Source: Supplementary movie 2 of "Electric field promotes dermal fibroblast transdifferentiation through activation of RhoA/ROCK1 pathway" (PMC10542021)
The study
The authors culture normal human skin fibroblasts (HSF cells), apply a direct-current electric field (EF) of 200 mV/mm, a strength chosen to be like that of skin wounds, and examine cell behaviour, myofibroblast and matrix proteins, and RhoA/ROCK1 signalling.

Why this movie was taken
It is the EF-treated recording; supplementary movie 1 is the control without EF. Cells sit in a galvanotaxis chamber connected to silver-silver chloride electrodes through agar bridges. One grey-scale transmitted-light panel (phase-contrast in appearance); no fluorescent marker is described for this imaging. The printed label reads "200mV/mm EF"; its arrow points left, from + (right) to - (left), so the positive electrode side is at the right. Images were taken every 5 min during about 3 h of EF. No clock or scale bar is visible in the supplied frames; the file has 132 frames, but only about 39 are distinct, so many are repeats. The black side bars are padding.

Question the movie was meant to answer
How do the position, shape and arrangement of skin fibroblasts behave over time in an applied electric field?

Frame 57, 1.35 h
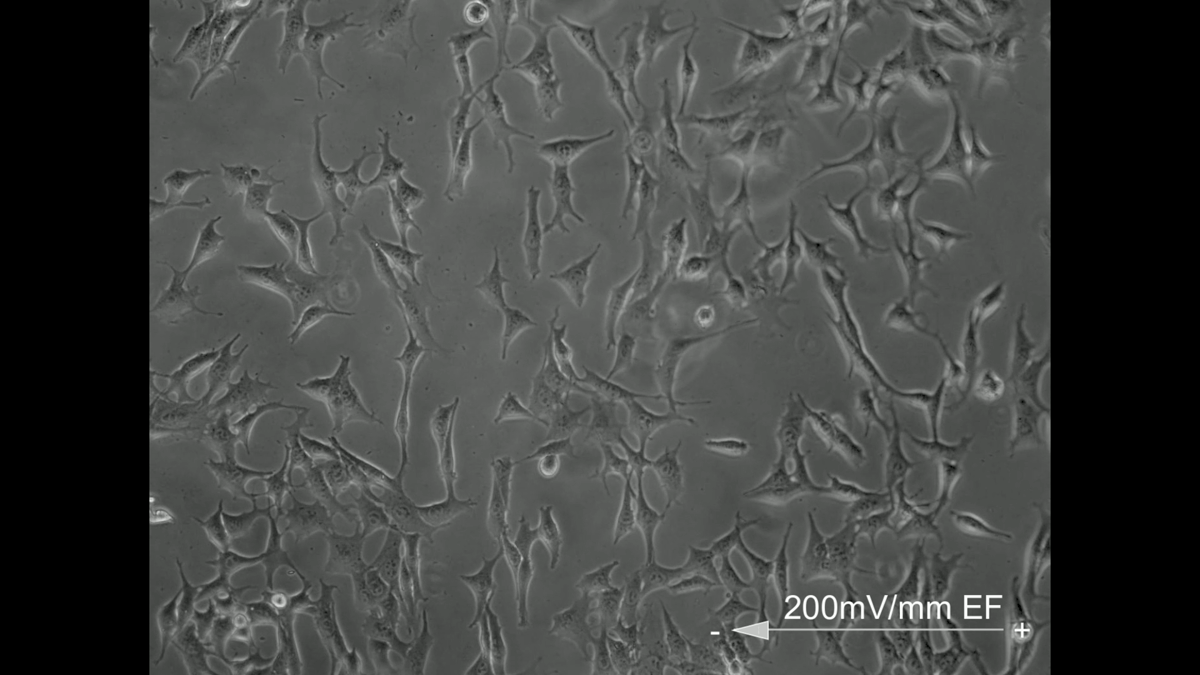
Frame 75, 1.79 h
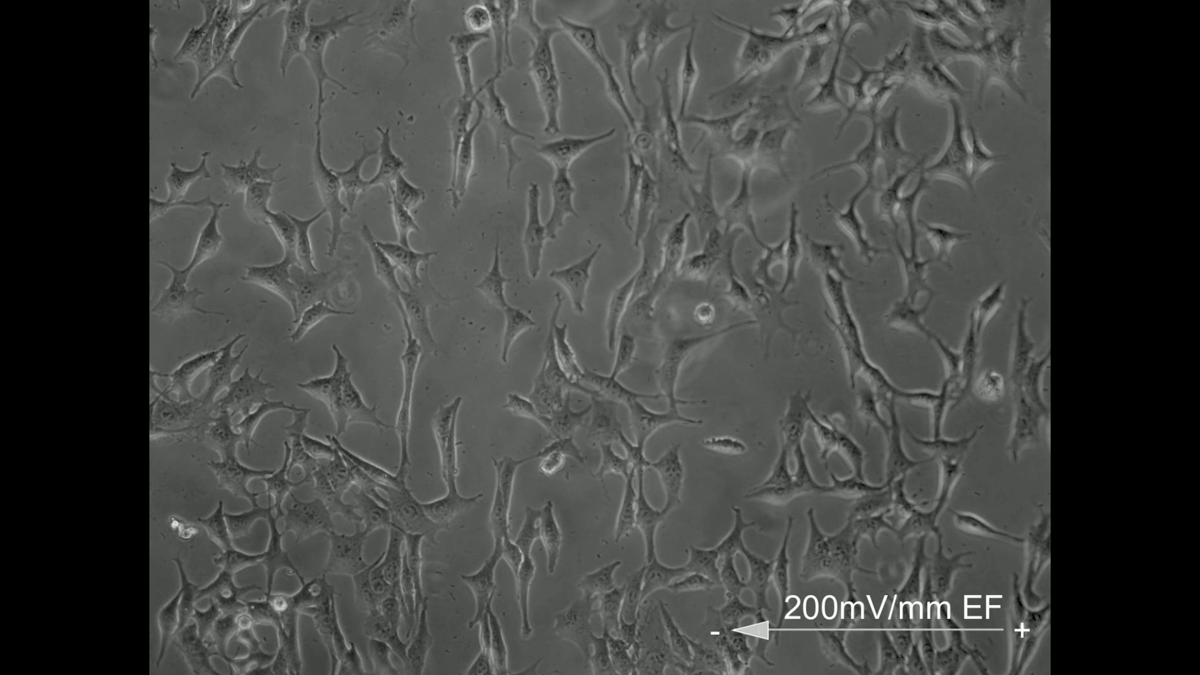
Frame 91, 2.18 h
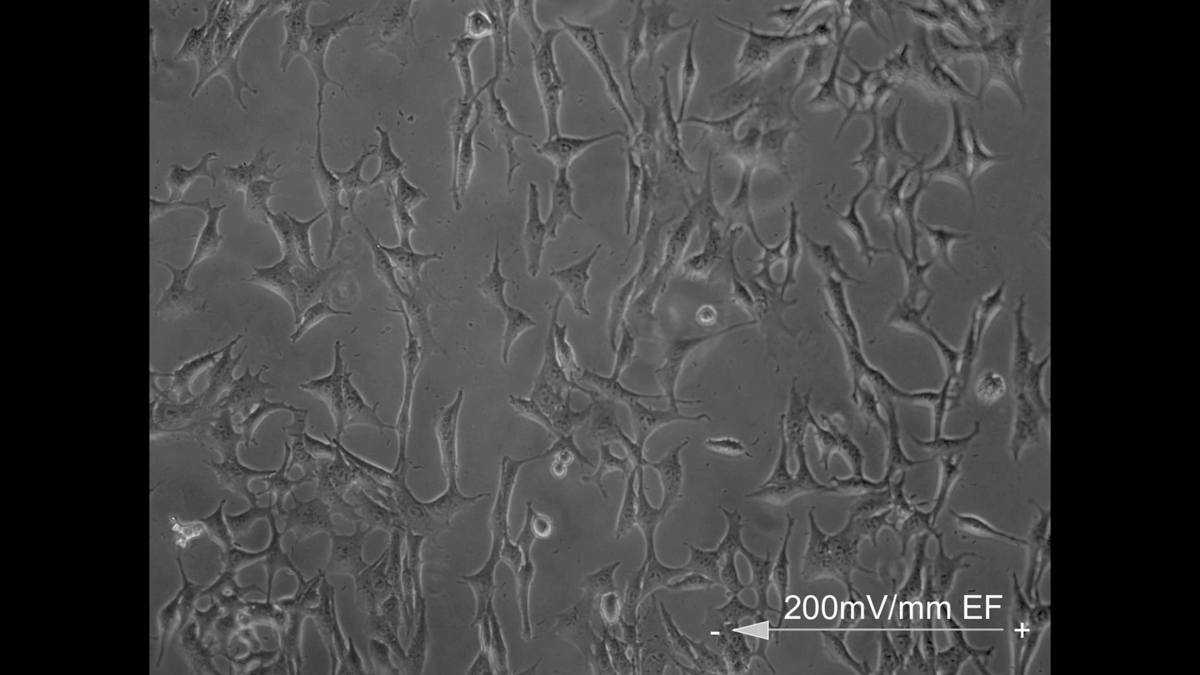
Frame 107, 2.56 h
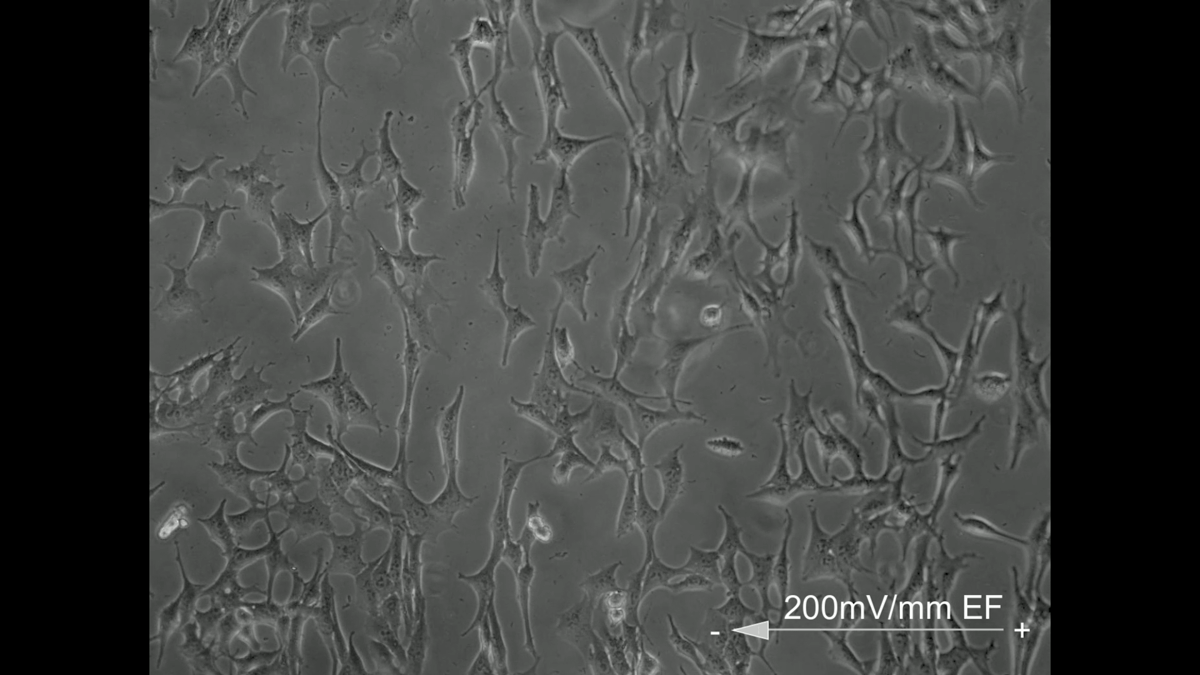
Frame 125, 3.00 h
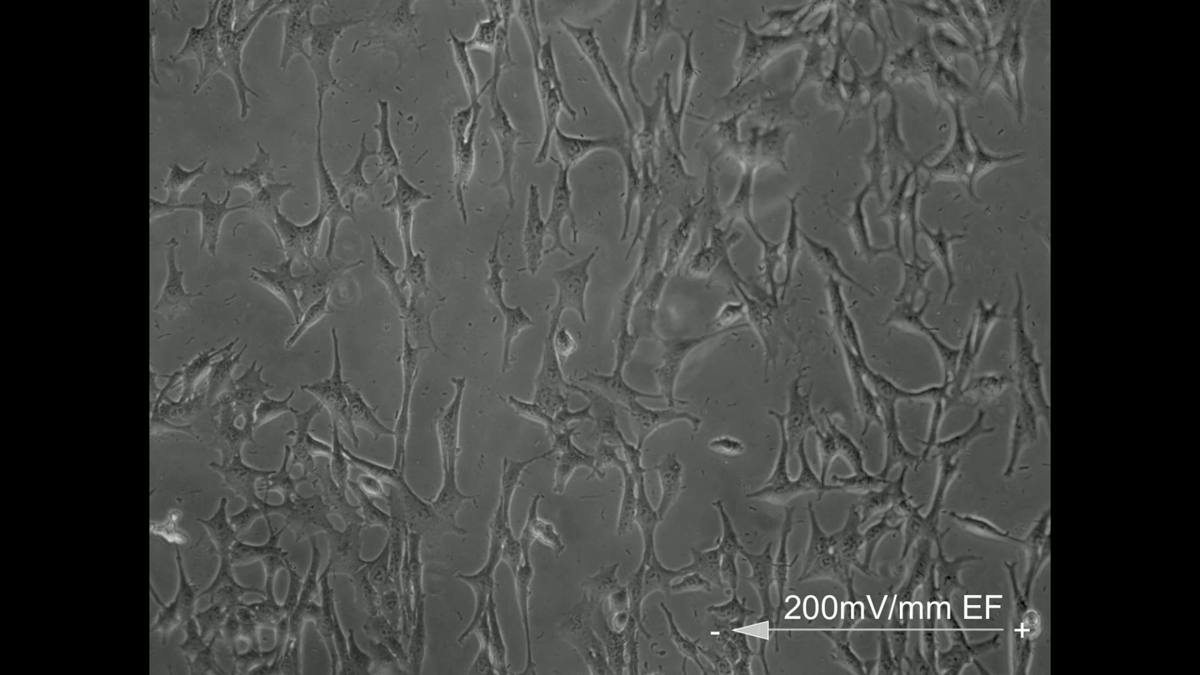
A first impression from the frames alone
Short dark rods increase, some in chains, consistent with bacterial growth during the recording. Seen: short uniform rods become common in later images, change place between images, and some lie end to end. The notes count fewer than ten in open ground at 0.58 h and about forty at 3.00 h, with no rise in the control. Inference: contamination is likeliest, but settling particles and improved focus could add to the count. It matters because bacterial products could alter fibroblasts and protein assays in only the EF sample. Alignment began before rods were common.

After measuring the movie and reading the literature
Likely bacteria increase in the electric-field movie
Small, jointed, shifting rods that look like bacteria become at least ten times more common over three hours in the one electric-field movie of skin fibroblasts and not in the one control, so that filmed sample was very probably contaminated.

In the single electric-field movie, short dark rods of even width lie between the fibroblasts, many joined into straight, bent or V-shaped chains with visible joints. No culture, sequence or fast imaging exists to prove identity, and I saw no division; the claim rests on form, turnover and number.

Rods absent from the four preceding images number 4-9 per image at 0.4-1.1 h and 37-47 at 2.67-2.92 h; the one control stays near zero per unit area after 0.5 h. A second detector on a fixed open-ground mask repeats this at three thresholds: up to 29-46 per image in EF, 0-2 in the control. By eye about 40 of 47 detections in the last image are rods or chains, whereas only 3-5 of 14 early ones are credible, so the early count is an overestimate and the exact fold change uncertain.

Focus and settling are poor explanations. Synthetic rods were recovered at 85-100% throughout. New rods are usually gone five minutes later, while true debris stays for hours. One chain stayed four images, swinging as if tethered.

Some evidence limits the growth reading. The rise is stepped, with a plateau near 2 h and a dip at 2.25 h, and the biggest step coincides with sharpening of a static particle. The rise was already clear before that step. The followed chain did not lengthen measurably in 15 min. Fitted doubling of 22-38 min fits fast bacteria, and the late rods are evenly spread rather than entering from one side, but release or carry-in remains possible. I put bacteria at about 95% and multiplication as the main cause at about 70%.

The paper does not report it: text, all five figures and the caption supplement were checked. Fig 2, the figure of this experiment, holds no micrograph. Rod contaminants of skin-cell cultures are known; the nearest paper opened is PMC7496648 (Brevibacillus). What is new is only its unreported presence here.

Any effect on the fibroblasts is untested. LPS raises the same collagens and alpha-SMA from 3 h (PMC7875929), but the paper's blots rise by 1 h, when filmed rods are few, and no blotted sample is known to be contaminated. With one EF movie, no link between field and bacteria can be drawn.

A separate caution: the EF field drifts about 30 px toward the positive side in the first 40 min, the control does not. Decisive tests: culture or 16S of retained medium and bridges, and a repeat in a verified sterile chamber.

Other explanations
(1) Settling inert debris, about 3%: static particles stay for 3 h, while most new rods are gone 5 min later; debris would not form jointed, bending chains. (2) Focus or contrast, about 2% as the main cause: synthetic recovery is flat and the rise is present before the late sharpening; but sharpening may inflate the last step. (3) Bacteria released or carried in from bridges, pools or fibroblast surfaces without much local growth, about 20-25%: fits the stepped count and turnover. Even spread argues against entry from one edge but not against mixing from above; a slight left bias at 1.2-2.6 h was seen. (4) Cell fragments or retraction fibres, about 2%: these do account for most early false detections, but not for the late free, jointed rods. (5) Field-driven accumulation, under 5%: orientations are spread and late density is even along the field axis; no EF replicate.

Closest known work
Nearest: PMC7496648 (opened): rod-shaped, spore-forming Brevibacillus contaminated primary keratinocytes, also 3T3-J2 fibroblasts and HEK293T, spread through tap water and spores surviving 70% ethanol. Same: rod contaminant in skin-cell culture. Differs: noticed by clouding over days and identified by 16S; no electric field. PMC7875929 (opened): 1 ug/mL LPS raises Col I, Col III and alpha-SMA in human skin fibroblasts progressively from 3 to 72 h, peak 24-48 h. Same markers as this paper; differs in purified LPS at known dose. PMC7784679 (abstract only): atmospheric Bacillus contaminant with filamentous motility; a lead. PMC6189992 (abstract only): current and motility of P. aeruginosa and E. coli, the bacteria being the intended subject. Left as new: only the unreported presence of such rods in this particular published EF movie.

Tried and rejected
First detector (all elongated dark spots) gave a flat 113-158 per EF image, swamped by cell edges, and its transient count was inflated by early drift; replaced by new-versus-previous counting with spiked rods. The first 20 min lack a valid background and are not used. A check's swapped-coordinate chain measurement is discarded; redone in a check. Early length percentiles contain cell processes, so no claim that chains lengthen. Side observation, not the finding: static debris in the EF movie moves about 30 px toward + and 14 px up in the first 40 min, control about 1 px at most, so the whole field drifts; if the Fig 2A tracks were not corrected this would mimic directed migration. No correction is described and the pixel scale is unknown, so the effect on Fig 2 is untested.

